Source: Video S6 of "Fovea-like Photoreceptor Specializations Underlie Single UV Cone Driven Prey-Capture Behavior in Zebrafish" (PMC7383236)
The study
The authors image cones in the eyes of living, immobilised zebrafish larvae about a week old, and ask whether UV cones in different eye regions respond differently to light.

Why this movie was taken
It shows their method for recording transmitter release from cones in the live eye. Horizontal cells, which contact the output terminals of all four cone types, express the glutamate sensor SFiGluSnFR (green, brighter when glutamate rises). UV cones express mCherry (red). The last frame is in grey, presumably the glutamate signal alone. Two-photon imaging, one panel, apparently the nasal retina example of Figure 8, probably recorded at 31.25 frames per second; mean of 7 stimulus repeats. Red, green, blue and UV LEDs flicker independently in a random on/off sequence at 12.8 Hz; coloured blocks at the right edge show when each is on. The movie opens with a title card; a clock in seconds is printed. Scale bar 5 µm.

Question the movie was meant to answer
Where and when does the glutamate signal change during the coloured flicker, and how do different places along the row compare?

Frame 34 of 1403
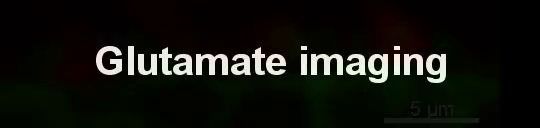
Cone photoreceptors here meet horizontal cells in the outer retina of a living zebrafish larva, at the first synapse in vision. In darkness a cone is depolarised, so calcium channels in its terminal (the pedicle) stay open and ribbon synapses release glutamate continuously. Light closes channels in the outer segment, the cone hyperpolarises, and release falls. Horizontal cell dendrites push into the pedicles, so SFiGluSnFR on their membrane sits close to the release sites: it should dim when a cone sees light it absorbs and brighten when that light goes off. Horizontal cells also feed back onto cones, so one colour can indirectly alter release from another cone type.

The sensor reads glutamate from all four cone types; mCherry shows which terminals belong to UV cones. Independent flicker of four LEDs will test which wavelengths control release at each place along the row, and how fast.

The tissue is only faintly visible behind the title, with patches of mCherry from UV cones lying on the outer side of an uneven SFiGluSnFR band, presumably horizontal cell dendrites and processes. The dimness comes from the title fade, so it says nothing about glutamate level, and no light response can be judged yet.

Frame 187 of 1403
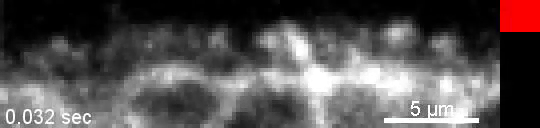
Horizontal cells send dendritic tips outward into the cone pedicles, and this is where release can be read. SFiGluSnFR outlines rounded profiles about 6 µm wide with dark interiors, most likely horizontal cell bodies with sensor on their membranes, so the band I called dendrites and processes is largely cell bodies. Small knobs rise from this layer.

Before the recording starts, mCherry marks which knobs lie in UV cone pedicles. Taking the end beside the stimulus blocks as the nearby one, the second knob in and a small knob on the far side of an oblique central process each sit inside a strongly labelled pedicle, as expected for dendrites invaginating toward the ribbons. The process runs along the edge of the latter pedicle, so its own input is unclear. Another strong pedicle, near the far end, holds little sensor. The knobs at both ends and the one just on the near side of the process have almost no mCherry, so red, green or blue cones probably drive them.

The brightest sensor lies at a junction between cell bodies, probably from densely packed membrane; it is at the display's ceiling, so glutamate changes there would be hidden.

The first red light is on at 0.032 s, and no knob has clearly changed from 0.000 s. One 32 ms sample is probably too early: the cone must hyperpolarise, then glutamate must clear and unbind from the sensor.

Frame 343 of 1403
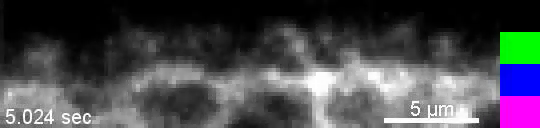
Cone terminals are now following the flicker, and the horizontal cell knobs already fall into types by the light they saw about 0.1 s earlier. The far-end knob and the small near-side knob beside the oblique process dim after red or green light and recover when both are off, as at 2.528 and 4.832 s. Red cones are the likeliest input, since their opsin also absorbs green light. The oblique process dims after green and tends to brighten after red, peaking at 3.104 s; that fits a green cone. The two knobs inside mCherry-labelled pedicles brighten together at 2.240 s, when recent samples lacked UV, and fade by 3.392 s after UV light, as UV cones should.

Release does not run down. The opening frames are bright because the cones had been in the dark, and most knobs are dim at 5.024 s because green or UV light had just preceded; at 4.832 s the far-end and near-side knobs were near their brightest.

The cell-body layer changes by a smaller fraction than the knobs. Its bright junction cannot be compared, because it sits at the display's ceiling.

Light steps last about 78 ms, so lag matters: the LEDs shown in a frame are not the ones its glutamate level reflects.

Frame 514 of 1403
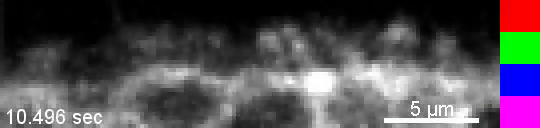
The cones keep following the flicker around a steady level, so no slow adaptation, bleaching or vesicle depletion shows. Their largest shared response comes from 6.9 to 7.3 s, when nearly every horizontal cell knob falls to its minimum while green light is on in every sample, usually with red or UV. Several cone types are then hyperpolarised at once. The near-side and end knobs recover first, by 7.520 s.

Neighbouring sites otherwise peak at different times. The outermost knobs at both ends are bright at 7.808 s, after a sample without red or green. The oblique process is bright at 8.672 s, after red alone, again as a green cone should be. The far-side knob and second knob, both in UV cone pedicles, lead at 9.440 and 9.536 s with UV off and ease by 9.728 s. Shared movement or bleaching would not produce this order.

The second knob is bright at 5.888 s although UV is on, because UV was off in the sample before. Release lags the light by about 0.1 s, so this supports its UV cone identity.

At 9.440–9.536 s the cap over the far dark-centred cell brightens with these UV cone sites while the nearby end of the layer stays low. A focus shift would not pick out one patch, so glutamate spreading from UV cone terminals, or dendrites just outside the focal plane, is likelier.

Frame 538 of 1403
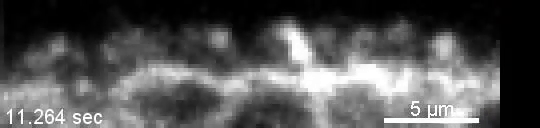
The cones first cut release together, then resume it by type. By 10.784 s, after green and then red with green, nearly all horizontal cell knobs are dim. The outermost knob at the nearby end rebounds most by 10.880 s, and the far-end and near-side knobs begin to rise. By 10.976 s the oblique process and both knobs in UV cone pedicles have also recovered.

The next steps separate them. After the green light at 10.976 s the outermost, far-end and near-side knobs dim, and the process dips slightly, while the UV cone sites stay high. At 11.168 s, with UV on, the UV cone sites fall instead. The process then climbs to its brightest by 11.264 s through red and UV light with green off. A green cone fits: green silences it, UV does not, and red light may raise it through horizontal cells driven by red cones. In other work on larval zebrafish, green cones are strongly colour-opponent in this way (PMC8669161).

The cell-body layer also brightens at 11.264 s, including beside the process. Local glutamate spread is possible, but these patches change with the knobs above them, so out-of-plane dendrites could contribute.

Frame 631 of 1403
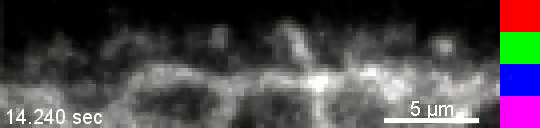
The cones keep adjusting release to the flicker, and each terminal follows its own recent light. The knobs in UV cone pedicles peak at 11.552–11.648 s and are already falling at 11.744 s, one sample after UV came on; the second knob is faint again at 12.800 and 13.760 s, after UV. That UV is off in those frames reflects lag, not a different cone.

The far-end, near-side and nearby outermost knobs are bright at 11.360 s, after darkness, and at 12.320 s, after blue and UV, and dim by 12.800 s after red. They behave as red cones should. The nearby outermost knob loses more glutamate after green than after red, so it may pool a red and a green cone terminal.

The oblique process is bright at 12.608–12.704 s with red on and green off, and dim at 13.760 s, just after green and blue light. Its dimming there, with green already off, fits green cone input once lag is counted.

The nearby cell-body layer peaks with the red-type knobs at 11.360 s and eases as they do. The junction stays at the display's ceiling, so whether its glutamate changes cannot be read.

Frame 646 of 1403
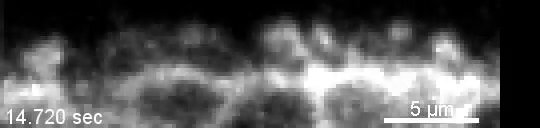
The cones recover release in two waves once the all-on light at 14.240 s ends, and this dense sampling separates their schedules. The far-end knob and the small near-side knob beside the oblique process brighten by 14.432 s, fall by 14.528 s, and are bright again at 14.720 s. Both rise one sample after red goes off and fall one sample after it comes on, so red cones with roughly 0.1 s of lag fit best. The nearby outermost knob follows the same course, so its dimming at 14.528 s with green off is also explained by red light.

The second wave has two causes. The two knobs in UV cone pedicles stay low through three UV-free samples and peak only at 14.624 s, then ease after UV returns: UV cone release recovers more slowly than red cone release. The oblique process peaks at the same sample, after red light with green off, and falls once red is off. Green cone release raised by red light, probably through horizontal cells, fits that better than UV input.

The nearby cell-body layer brightens strongly with the red-type knobs and the cap over the far dark-centred cell much less, so the change is local rather than bulk movement; pooled glutamate and out-of-plane dendrites both remain possible.

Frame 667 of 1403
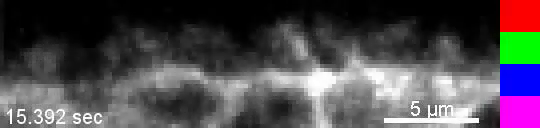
The cones cut release together after the dark moment at 14.720 s, then a selected subset resumes it. By 14.912 s, after green and UV light, most horizontal cell knobs have dimmed. At 15.200 s three brighten sharply: the oblique process, a small knob well to its far side above the far dark-centred cell, and the outermost knob at the nearby end. The knob immediately on the far side of the process, in a UV cone pedicle, stays weak, as does the second knob. The far-end and near-side knobs rise only partly.

The preceding sample had red and UV on but green and blue off. The process and the small outlying knob are therefore probably served by green cones, whose release can rise in red light, while the silent pair fits UV cones and the weak pair red cones. All three responders fade by 15.296 s after green comes on with blue still off, which favours green. The outermost knob does not fit a pure red cone here, so a red and a green terminal may overlap at it.

The nearby cell-body layer also falls, recovers at 15.200 s and falls again with these knobs.

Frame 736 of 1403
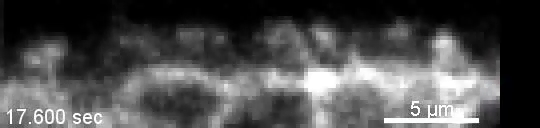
UV cones keep releasing glutamate through green light while the other terminals fall silent. At 16.832 and 17.216 s, with only green on and green also on just before, the second knob and the knob immediately on the far side of the oblique process are brightest; the outermost knobs at both ends, the near-side knob and the oblique process are weak. The bright pair lies in mCherry-labelled pedicles and UV had been off in the preceding sample, so both are most likely UV cone sites. The far-side knob here is not the one that brightened at 15.200 s, which lies farther along over the dark-centred cell and fits a green cone.

The pattern reverses at 16.448 s, after UV alone: the end and near-side knobs are bright and the second knob weak, as red and UV cones should be. At 17.312 s both groups are bright together, so they are not obliged to alternate; each simply follows its own colour.

The process stays dim through this run of green light, as a green cone would.

The nearby cell-body layer brightens and dims with the red-type knobs, suggesting that its signal comes mostly from those terminals.

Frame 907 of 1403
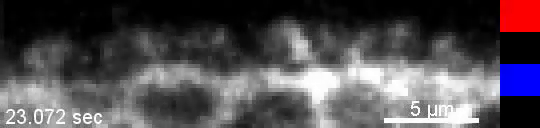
The cones' groups come together and apart as the light sequence changes, as independent colour inputs would make them do. The oblique process and the outermost knob at the nearby end brighten together at 18.560 and 22.208 s, as at 15.200 s, each time after a sample with red and UV on and green off. The far-end knob is only moderately bright then. The process behaves as a green cone site, and the nearby outermost knob again looks like a red-type site with extra green cone input. At 23.072 s, after red and UV, the process is still fairly bright while the nearby outermost knob is low and the far-end knob has fallen, as red-absorbing cones should.

The pair in UV cone pedicles follows neither: it is bright at 18.368 s, at 20.864 s in darkness and at 21.344 s, and faint at 22.400–22.592 s under and just after UV.

The cell-body layer brightens at 20.288 and 21.248 s under both ends when the far-end knob is bright, shortly after samples with red and green off. At 22.208 s the far end of the layer falls though the nearby outermost knob is at its brightest, so red cone terminals, more than that knob, probably set the layer's level there.

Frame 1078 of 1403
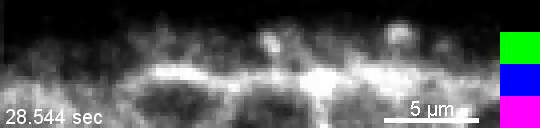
The cones pass through low release, then red and UV cone terminals take turns as their own colours come and go. Most horizontal cell knobs are weak at 25.856 s, after red, green and UV light. By 26.144 s, after darkness, the end knobs, the near-side knob and both knobs in UV cone pedicles are all bright, so recovery is shared when every light has been off. The oblique process lags, and peaks at 26.528 s.

At 26.720 and 27.584 s the far-end, near-side and nearby outermost knobs are bright while the second knob stays weak. By 28.544 s this reverses: after four samples with green on and UV off at least in the last three, the far-side and second knobs are near their maximum and the red-type knobs are silent. UV is on in that frame, but release reflects light about 0.1 s earlier. The pair eases over the following 0.2 s, which supports UV cones with a slow response.

The cap over the far dark-centred cell brightens with this pair and stays bright slightly longer, while the layer's nearby edge remains low. Different patches of the layer therefore follow different terminals nearby.

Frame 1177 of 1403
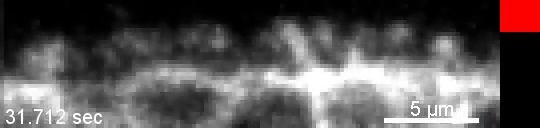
Red and UV cone terminals again peak at different moments, but they are not locked in opposition. At 29.024 s both groups and the oblique process are bright after darkness. Most sites then weaken by 30.080 s and reach their minimum from 30.27 to 30.46 s, after a run of green light. The far-side and second knobs, in UV cone pedicles, recover first at 30.560–30.656 s under red, green and blue light, while the red-type knobs stay silent because red or green is on. At 31.040 s, after all lights, the end and near-side knobs have rejoined, and at 31.328 s nearly all knobs are bright. By 31.712 s, after UV and blue light, the UV cone sites have faded and the red-type knobs and the process stay bright.

This is what four independent flickers would produce: each terminal follows its own colour. In other work UV cones are only weakly colour-opponent (PMC8669161), so horizontal cell feedback is not needed to explain the exchange.

The cap over the far dark-centred cell brightens with the UV cone sites, and the layer's two ends brighten mainly with the red-type knobs, supporting a local origin for each patch.

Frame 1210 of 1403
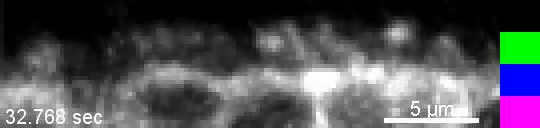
Red and UV cone terminals pass through separate and shared peaks within one second, each tracking its own light. By 31.904 s, after darkness, the far-side knob of the oblique process and the second knob brighten sharply; they fade by 32.096 s after UV. The near-side and far-end knobs peak at 32.288 s after blue and UV without red or green, while the UV cone pair stays low because UV was recently on. The pair recovers as UV stays off: the second knob starts to rise at 32.480 s, and at 32.576 s it and the far-side knob join the far-end and near-side knobs near their maximum. The pair dips at 32.672 s, just after UV, and leads again at 32.768 s, after red, green and blue light have dimmed the red-type knobs.

Blue light does not stop this pair, since it brightens right after blue alone at 32.480 s. With their mCherry-labelled pedicles, that makes UV cones much the likelier source than blue cones.

The nearby cell-body layer is bright at 32.288–32.576 s and falls at 32.768 s although the pair is bright. Its signal therefore probably comes mostly from the red-type terminals.

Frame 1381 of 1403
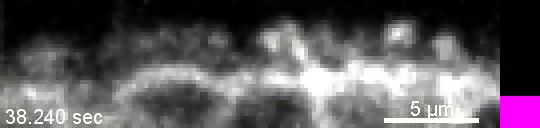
The cones again cut release together, then resume it one type at a time. At 33.824 s, after green with red or UV, nearly all horizontal cell knobs are at their minimum. The near-side, far-end and nearby outermost knobs return first, by 33.920 s. The far-side and second knobs, in UV cone pedicles, follow by 34.016 s once UV has been off, and the oblique process by 34.112 s. Red cones lead because UV cone release recovers more slowly.

At 35.456 s, after blue alone, most knobs are bright together: blue light silences none of them strongly. The process peaks at 36.416 s after red alone, as a green cone site helped by red light would. It is much weaker at 37.376 s, when the same LEDs are showing but UV alone preceded. Release therefore depends on the preceding light, not just the displayed LEDs. At 38.240 s, after red and green, the far-side and second knobs lead, while the far-end knob is moderate.

The size of the swings has not shrunk, so the terminals show no rundown after 38 s.

The nearby cell-body layer falls and recovers with the red-type knobs.

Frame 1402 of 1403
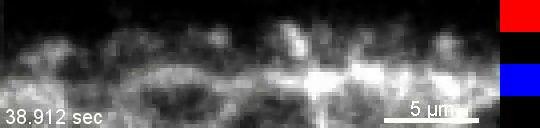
The cones end the recording with another sequence of reduced release and recovery, each type on its own colour. The far-end knob and the oblique process's near-side knob peak at 38.336 s under UV alone, dim by 38.528 s after red, green and blue light, and recover by 38.816 s after darkness. Both fall again by 38.912 s with red back on, as red cones should, though steps between samples are missed.

The two knobs in UV cone pedicles fade from 38.240 s under UV and stay weak even in the dark frame at 38.720 s, after another UV flash at 38.624 s. UV cone release thus returns more slowly than red cone release. The far-side knob starts to recover at 38.816 s, but the second knob is faintest at 38.912 s.

The oblique process brightens sharply at 38.912 s, just as red light returns with green off and the red-type sites fall. That fits a green cone relieved by red light, with red cones acting through horizontal cells as the likeliest route, although the movie does not test it.

The nearby cell-body layer is lowest at 38.624–38.720 s, when the outermost knob has already begun to recover, and brightens by 38.816 s. This delay suits glutamate that builds up more slowly than release at individual terminals.

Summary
Cones release glutamate continuously in darkness. Light they absorb hyperpolarises their terminals and cuts release, and horizontal cells sense this at dendritic tips inside the pedicles. SFiGluSnFR on those tips, the knobs above the horizontal cell bodies, reports the changes. mCherry, shown before the recording, places the second knob from the nearby end and the knob on the far side of the oblique process in UV cone pedicles.

Release fluctuates around a steady level from the first second to 38.9 s, with no rundown: what looks like an early fall is the light just before each frame. Nearly all sites dim together at 7.0–7.3, 10.8, 15.5, 30.3–30.5 and 33.8 s, after runs of green light with red or UV, then recover at different times. Release follows the light with about 0.1 s of lag, and sites of the same type rise and fall together whatever their place in the row.

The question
Glutamate signals change most, relative to baseline, at the knobs, throughout the flicker; the cell-body layer changes by a smaller fraction, and its bright junction is at the display's ceiling and cannot be read. Comparing every 96 ms sample with the light before it sorts the places. The second and far-side knobs fall after UV light only, by about a third, and match each other closely; with their mCherry they are UV cone sites. The far-end and near-side knobs fall after red or green and are probably red cone sites. The oblique process and a small knob above the far dark-centred cell fall after green and rise after red, so they fit green cones. The nearby outermost knob falls after both red and green, more after green, and may mix two terminals. No site responds mainly to blue. Frames 646 and 712 show the red-type and UV sites apart; frame 538 shows the process bright.

UV cone sites also respond more slowly, with suppression outlasting UV by 0.2–0.3 s, while red-type sites have mostly recovered by 0.2 s. Other work found nasal UV cone release to be less transient than dorsal release (PMC8318593). One row cannot compare eye regions, and the light explains only about half of the variation at these sites, partly because some steps fall between samples.

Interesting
1. Green cone sites brighten when red light comes on with green off, by about 15–20%, though red-type sites fall. Horizontal cells driven by red cones could relieve green cones; in other work larval green cones are strongly colour-opponent and red cones are not (PMC8669161). Confidence in the brightening is moderate to high; in feedback here, moderate. Blocking feedback should abolish it.

2. Red-type and UV sites often look opposed, but over the whole movie their levels are weakly positively correlated. The exchange mostly reflects independent flickers rather than one cone type suppressing another. Confidence is high. Driving one LED at a time would test it.

3. Patches of the cell-body layer follow different cones. Both ends follow red and green, and the cap over the far dark-centred cell follows UV, with a delay of about 0.1–0.2 s. Glutamate spreading from terminals, or dendrites just outside the focal plane, could do this. Confidence is moderate in the patches and low in the cause. Bulk movement is unlikely, since the image does not drift; blocking glutamate uptake should prolong true spread.

